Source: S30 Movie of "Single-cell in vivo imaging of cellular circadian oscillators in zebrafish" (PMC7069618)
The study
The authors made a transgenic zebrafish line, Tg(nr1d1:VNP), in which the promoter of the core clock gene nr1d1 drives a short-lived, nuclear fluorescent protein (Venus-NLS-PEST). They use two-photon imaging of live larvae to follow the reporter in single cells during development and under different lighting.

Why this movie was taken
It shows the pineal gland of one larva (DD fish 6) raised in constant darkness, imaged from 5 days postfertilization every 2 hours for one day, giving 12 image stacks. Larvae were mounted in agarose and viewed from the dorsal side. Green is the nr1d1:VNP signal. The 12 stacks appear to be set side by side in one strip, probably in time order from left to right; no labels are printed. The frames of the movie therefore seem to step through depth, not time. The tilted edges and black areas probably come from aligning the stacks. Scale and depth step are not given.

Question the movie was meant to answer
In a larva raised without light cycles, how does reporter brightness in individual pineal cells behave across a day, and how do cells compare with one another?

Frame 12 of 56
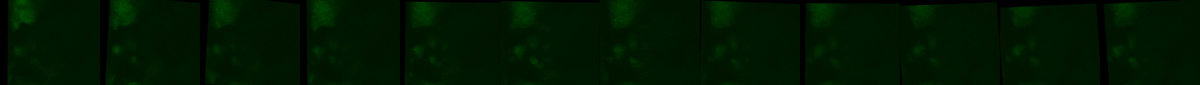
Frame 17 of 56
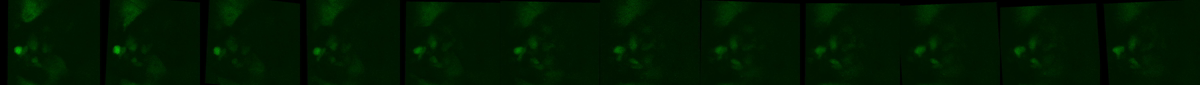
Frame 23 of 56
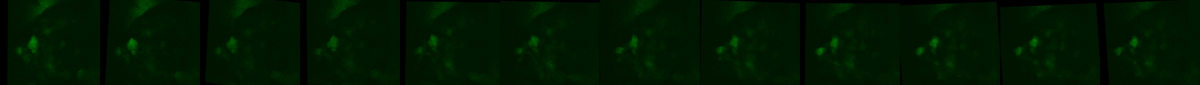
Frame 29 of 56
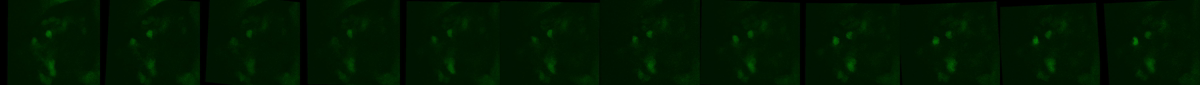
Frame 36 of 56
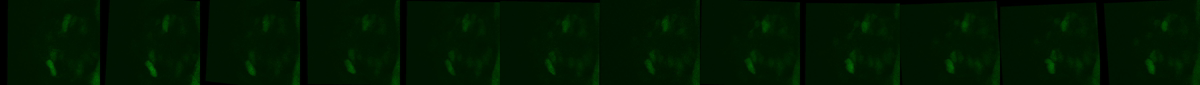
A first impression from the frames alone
Two neighbouring pineal cells share an early fall and then go opposite ways. At its own sharpest plane, the upper nucleus drops by nearly half at the third and fourth time points and is back near its starting level in the last three. The round nucleus peaks weakly near the seventh and is lowest at the twelfth. In the last time points the upper nucleus is plainly the brighter of the two (frames 29-30), the reverse of the first two. The round nucleus is sharpest at almost the same plane in every stack, and the upper one was compared at its sharpest plane, so focus is an unlikely full cause. A global imaging change cannot move neighbours in opposite directions. Inference: their nr1d1 promoters follow different time courses in darkness, through clock phase, damping, or a developmental rise in one and fall in the other.

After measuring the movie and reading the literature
Two neighbouring clock-reporter cells diverge modestly in darkness
In one dark-raised zebrafish larva, two close pineal cells dim together and then one brightens while the other stays nearly flat; the apparent swap in which is brighter is a depth effect, nearly every cell shares the early dimming, and the cause of the remaining difference is untested.

Untested first: there is no second nuclear colour, no raw intensity data and only one day, so why these two cells differ cannot be decided here.

What is seen concerns one pair in one dark-raised larva. At its sharpest plane the upper nucleus falls from 104 to 52 grey levels by the fourth stack and recovers to 95-97. The round one falls from 68 to 45, rises weakly to 53 and ends at 39. The first reader's brightness courses are largely right.

Two parts of the reading do not stand. The swap in which cell is brighter exists only at fixed planes such as frames 29-30: the upper nucleus moves about one plane deeper while the round one stays put. Compared at best focus, the upper nucleus is brighter in 12 of 12 stacks. And the early fall is shared by 17 of 18 nuclei. Three of four non-nuclear regions also dim, one of them at the detection floor, but the fourth does not, and nuclei dim more. Optics may therefore be only part of it. In the other dark-raised larvae just 6 of 29 and 3 of 35 nuclei fall like this.

A difference in course remains. The upper-to-round ratio goes from 1.7 to 2.6 through depth, and from 1.7 to 2.4 in the deeper half away from the overlying lobe; scatter is 0.11-0.13 log2. Against it, most of the change is a single step between stacks eight and nine, when both nuclei shift. Alignment or shape change may have inflated it.

Is it unusual? Gaps this large occur in 2 of 12 close pairs here, 6 of 39 and 6 of 41 in the other dark-raised larvae and 7 of 68 in a light-dark larva. But riser-faller pairs among bright nuclei number 3 of 6 here, 4 of 17 in DD fish 5, 0 of 15 in DD fish 7 and 0 of 68 in the light-dark fish. In that last fish nearly all cells follow one daily wave. The hourly dark movie gave one usable pair, which did not diverge. I therefore claim recurrence only in DD fish 5 and 6.

The source paper is the nearest known work. It plots these dark-raised cells together (Fig 5i), counts one rhythmic cell of 41 in this fish (Fig 5k) and describes persistent developmental trends with variable cells. A reviewer noted seemingly rhythmic dark cells in S4c, and the authors conceded weak rhythms cannot be excluded; S4c itself could not be opened. Ordinary heterogeneity with some alignment error is my best reading, at about 55%.

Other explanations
(1) Registration, shape or depth change produces much of the late divergence, about 30%. For: the step at panels 8-9 coincides with shifts of both nuclei and tilting panel edges; the lobed group changes axial shape. Against: the deeper half-profile and local-background integration keep the trend, and the ratio goes on rising from 2.20 to 2.64. It fully explains the swap at frames 29-30. Not decided: no structural marker.

(2) Weak, dephased circadian oscillation in each cell, about 8%. For: trough and recovery in the upper nucleus. Against: the trough coincides with the shared fall; one cycle cannot separate rhythm from trend; only 1 of 41 cells in this fish met the authors' criterion (Fig 5k), and I could not match it to either nucleus.

(3) Cause of the shared early fall: acquisition/optics, or reporter decay after light at mounting (the authors' reply calls nr1d1 light-induced). For optics: three of four non-nuclear regions also dim, one at the detection floor. Against optics alone: deep edge unchanged (1.00), and nuclei fall more (0.70 against 0.81-0.86). Against a general mounting response: only 6 of 29 and 3 of 35 nuclei fall in the other dark-raised fish. Untested. This concerns the fall, not the later divergence.

(4) Pure noise in this pair, <5%: net change 0.5-0.7 log2 against scatter 0.11-0.13, although registration errors are correlated.

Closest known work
PMC7069618 (source, opened) is the nearest: same fish and method, dark-raised cells plotted together (Fig 5i; S4c by description), heterogeneous trajectories, damped oscillation. Left as new: only the neighbour-pair counts and the note that 17 of 18 nuclei dim early in DD fish 6.

PMC546037 (passages read): per3-luciferase larvae, light-dependent development of gene expression; bioluminescence and pooled mRNA in the passages read, not neighbouring pineal cells.

PMC3039656 (keyword passages): light-induced zebrafish genes; the passages returned did not report nr1d1 induction.

Abstract only: PMC5147766 (pineal clock blocked), PMC8280200 (stochastic model of cellular clocks in zebrafish cultures). Dekens, Ziv, and Carr and Whitmore are known here only through the source's discussion.

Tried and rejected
Checked: saturation (none); background drift (22-23); bleed-through from the overlying lobe (deeper half still diverges); a linear x-y-z gradient (24% of variance).

Failed or limited: S29 and S17 first gave no numbers because of black borders, rerun in a check. S32 yielded only 6 cells and 1 pair with the same kind of detection. Some shallow S31 peaks may be skin, so the bright-only counts are preferred. The correction notice could not be opened.

Corrected from my first report: the 8-15% figures used a 0.76 cut-off that just excluded this pair; they are replaced by counts at 0.75. 'All three dark-raised fish' is narrowed, since DD fish 7 has 0 of 15 among bright cells. The non-nuclear regions were four, not three, and one did not dim.

